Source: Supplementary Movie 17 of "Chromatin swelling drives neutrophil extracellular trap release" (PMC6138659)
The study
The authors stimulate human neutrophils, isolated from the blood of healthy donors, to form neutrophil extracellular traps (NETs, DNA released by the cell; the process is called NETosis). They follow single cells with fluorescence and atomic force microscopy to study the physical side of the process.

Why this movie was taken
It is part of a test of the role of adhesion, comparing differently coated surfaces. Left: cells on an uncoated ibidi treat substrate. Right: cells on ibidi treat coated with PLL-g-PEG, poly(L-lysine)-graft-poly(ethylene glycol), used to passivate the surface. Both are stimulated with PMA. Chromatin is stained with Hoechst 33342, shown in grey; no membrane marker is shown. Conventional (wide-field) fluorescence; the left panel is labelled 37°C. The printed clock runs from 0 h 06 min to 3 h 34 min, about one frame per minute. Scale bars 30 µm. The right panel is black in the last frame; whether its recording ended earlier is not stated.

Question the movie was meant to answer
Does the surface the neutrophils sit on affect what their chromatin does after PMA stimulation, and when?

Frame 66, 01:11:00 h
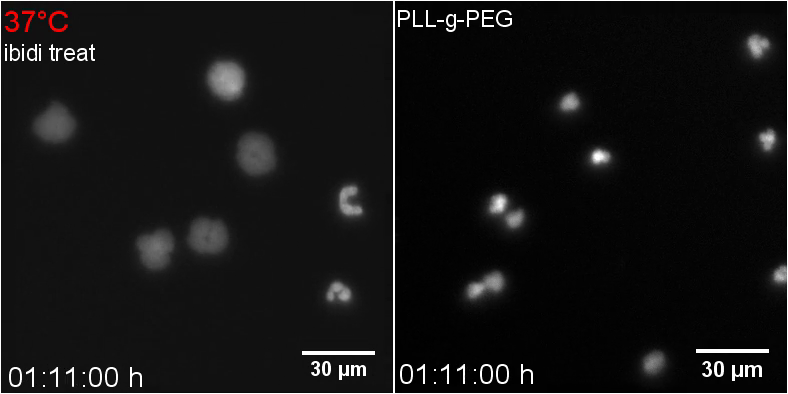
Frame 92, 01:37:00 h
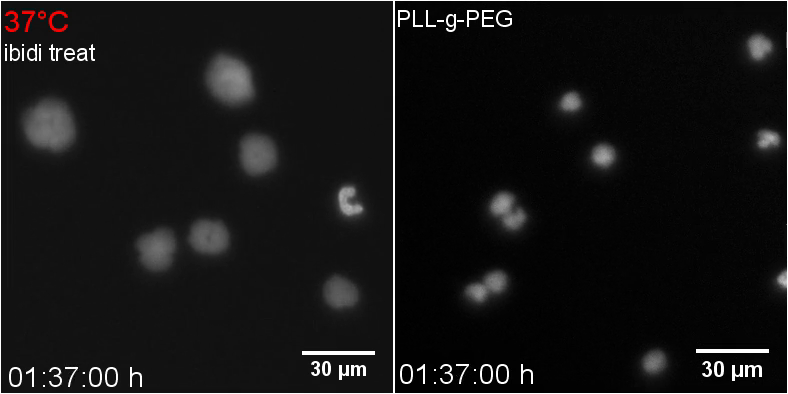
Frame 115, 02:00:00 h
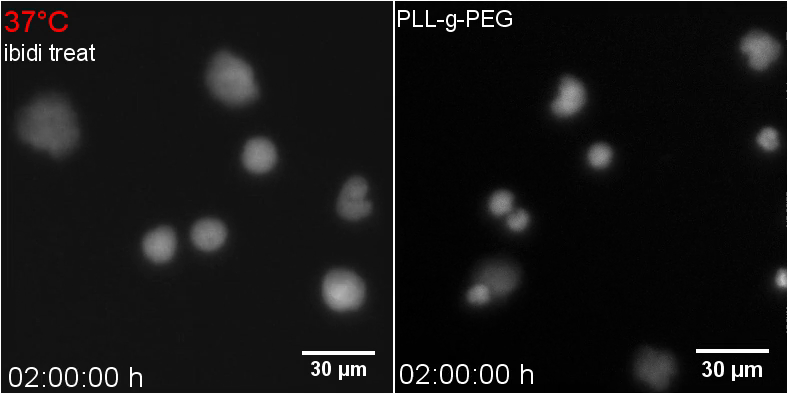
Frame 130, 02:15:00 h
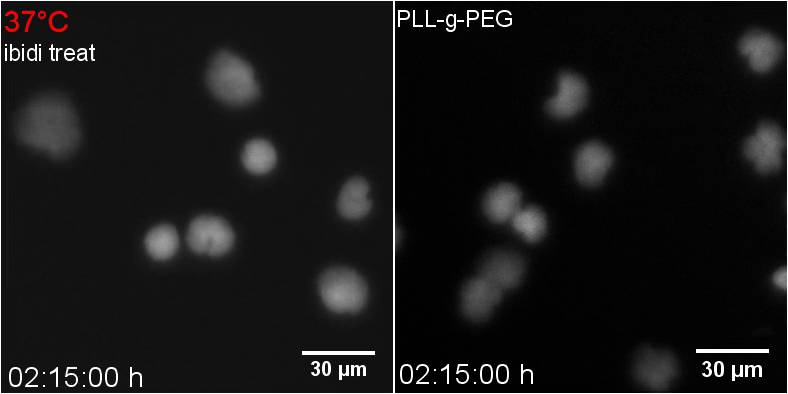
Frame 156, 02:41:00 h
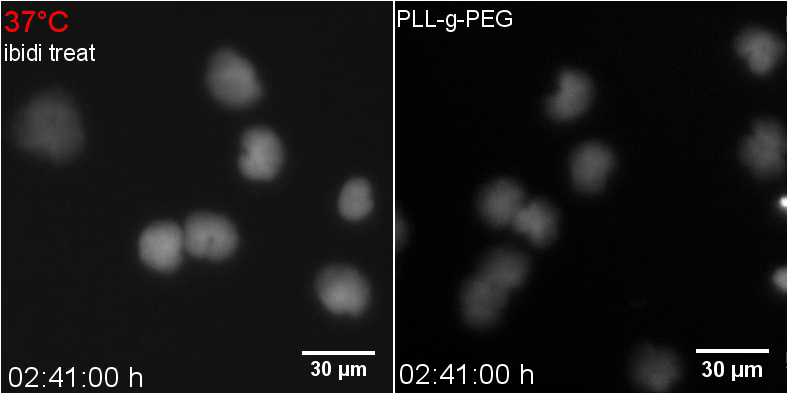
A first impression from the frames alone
DNA-poor hole or notch of the original nucleus seems to reappear in the burst cloud after a smooth-ball stage. Frames show: the uppermost nucleus passes through a ring with a dark centre at 53-59 min. The U-shaped nucleus keeps a dark slit near its middle from about 59 min to past 1 h 41 min, looks like a smooth ball near 2 h, then shows a dark dimple when it expands at about 2 h 15 min. The C-shaped nucleus also becomes a ball and then a cloud with a notch near the side where the C was open. Known: the centrosome and Golgi usually sit in the hollow between neutrophil lobes. Inference: something in that hollow (centrosome, granule cluster, membrane or lamina remnant) may survive decondensation and exclude DNA, or the lobes may never fully mix and the gel keeps a memory of nuclear shape. The notes treat the notches only as restraint arising during expansion.

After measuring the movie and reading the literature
Some burst neutrophil clouds keep the nucleus's hollow
In one of three named neutrophils the dark hollow of the original nucleus comes back in the burst DNA cloud almost where it was last seen, in a second a dent forms on the formerly open side, and in the third nothing returns; a wider check in one recording finds a modest memory of nuclear shape that small independent samples did not establish.

Neutrophils stimulated with PMA swell their lobed nuclei until chromatin fills the cell, round into a ball, then burst. The first reader saw three nuclei whose hollow seemed to return after the ball stage. The count is one yes, one partly, one no.

First, what speaks against a general claim. The same pattern test in two independent panels did not establish the effect: 40°C, 5 cells, p=0.31; PLL-g-PEG, 6 cells, p=0.04 over the whole disc but 0.20 inside. Its own control failed there, so they are too small to decide. In Movie 3 the core of the cloud shows no significant memory (15 cells, p=0.08), and only 4 of 27 clouds have a deep void.

In the U-shaped nucleus the dark spot fades gradually, is undetectable for about ten minutes, and returns about 1.2 µm away. Its mouth points the other way. The C-shaped nucleus gains a notch on its formerly open side, 5 µm from the earlier void. The uppermost nucleus loses its hole for good.

In Movie 3, the wider field of this recording, 15 cells truly contracted to a ball. Their burst clouds resembled their own swelling pattern more than other cells' (0.36 against 0.01, p=0.0004). Places dark during swelling were still dark in the ball (rank 0.23, p=0.003), so the ball is not fully smooth. Where opening and notch are both clear, six of seven agree within 60°, the U cell being the exception; those cut-offs were set afterwards.

Cause is untested in the wide-field cells. In one of six confocal cells, membrane-dye-positive material lies in the bend of the nucleus and remains a DNA-poor spot through rounding and rupture (Hoechst 0.39-0.75 of surroundings). Two other cells keep a red spot with only a weak or fading DNA dip. The centrosome is disfavoured, since tubulin dots vanish as swelling starts, and the lamina disperses.

The main rival is rupture itself: the paper shows that rupture is directional and tied to nucleus position (Fig. 6), so notch and old shape could align without memory in the gel.

The source paper reports recognisable shape in early swelling (Fig. 2d) and pictures the trapped membrane spot without comment (Figs 1a, 6b). Returning patterns in salt-swollen nuclei are known. What remains is following the pattern into the burst cloud, in one recording.

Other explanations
1. Notches made at rupture (membrane remnant restrains one side). FOR: C notch 5 µm from its earlier void; U mouth reversed; notches without earlier counterpart (M3_37, M3_51); paper shows rupture is directional and linked to nucleus position and cell long axis (Fig. 6), which could itself align notch and old nuclear shape without any memory in the gel. AGAINST: the faint pattern is already in the ball before rupture. About 45% for a single notch; could explain much of the directional match.
2. Cell outline or adhesion carries the memory. FOR: match strongest with outline included; core null. AGAINST: 0.26-0.29 inside radius 0.65, p 0.001-0.004. Likely contributes.
3. Fixed camera or illumination pattern. AGAINST: lobed stage versus burst core at the same place 0.03, p=0.32. Under 5%.
4. Centrosome. AGAINST: tubulin dots vanish by the start of P2; centrioles not stained.
5. Lamina wall. AGAINST: lamin B1 tears and disperses; a small remnant not excluded.
6. Chance. Argued against for the Movie 3 group, not for any single cell.

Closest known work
PMC6138659 (source, opened): nuclear shape kept in early swelling, and the trapped membrane spot pictured without comment. Left as new: following the pattern through the ball into the burst cloud.
PMC8933507 (opened in passages): photoconverted patterns in isolated nuclei fade on salt swelling and return on recontraction. Same kind of hidden spatial memory; differs in isolated nuclei, reversible swelling, no NETosis or rupture. This is the nearest other paper.
PMC8458647, PMC5423591, PMC6288403: search openings only, no such result visible there. PMC7132277, recalled as a NETosis live-imaging study, unavailable, so not checked.

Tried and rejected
First crops misplaced, redone. First void tracker merged touching cells after the burst, replaced by a fixed window. Strongest-void angles on all cells were noisy because central voids have no useful angle. Opening cut-offs planned too high gave no statistics and were re-cut afterwards. Automatic red-spot finder jumped between objects in three of four confocal cells; following from fixed starts kept the lower-middle, four-lobe and left spots and lost the upper-right one. Pattern test in the 40°C and PLL-g-PEG panels did not give an independent confirmation and its own control failed. Seven Movie 3 candidates dropped as not ball-to-burst events.

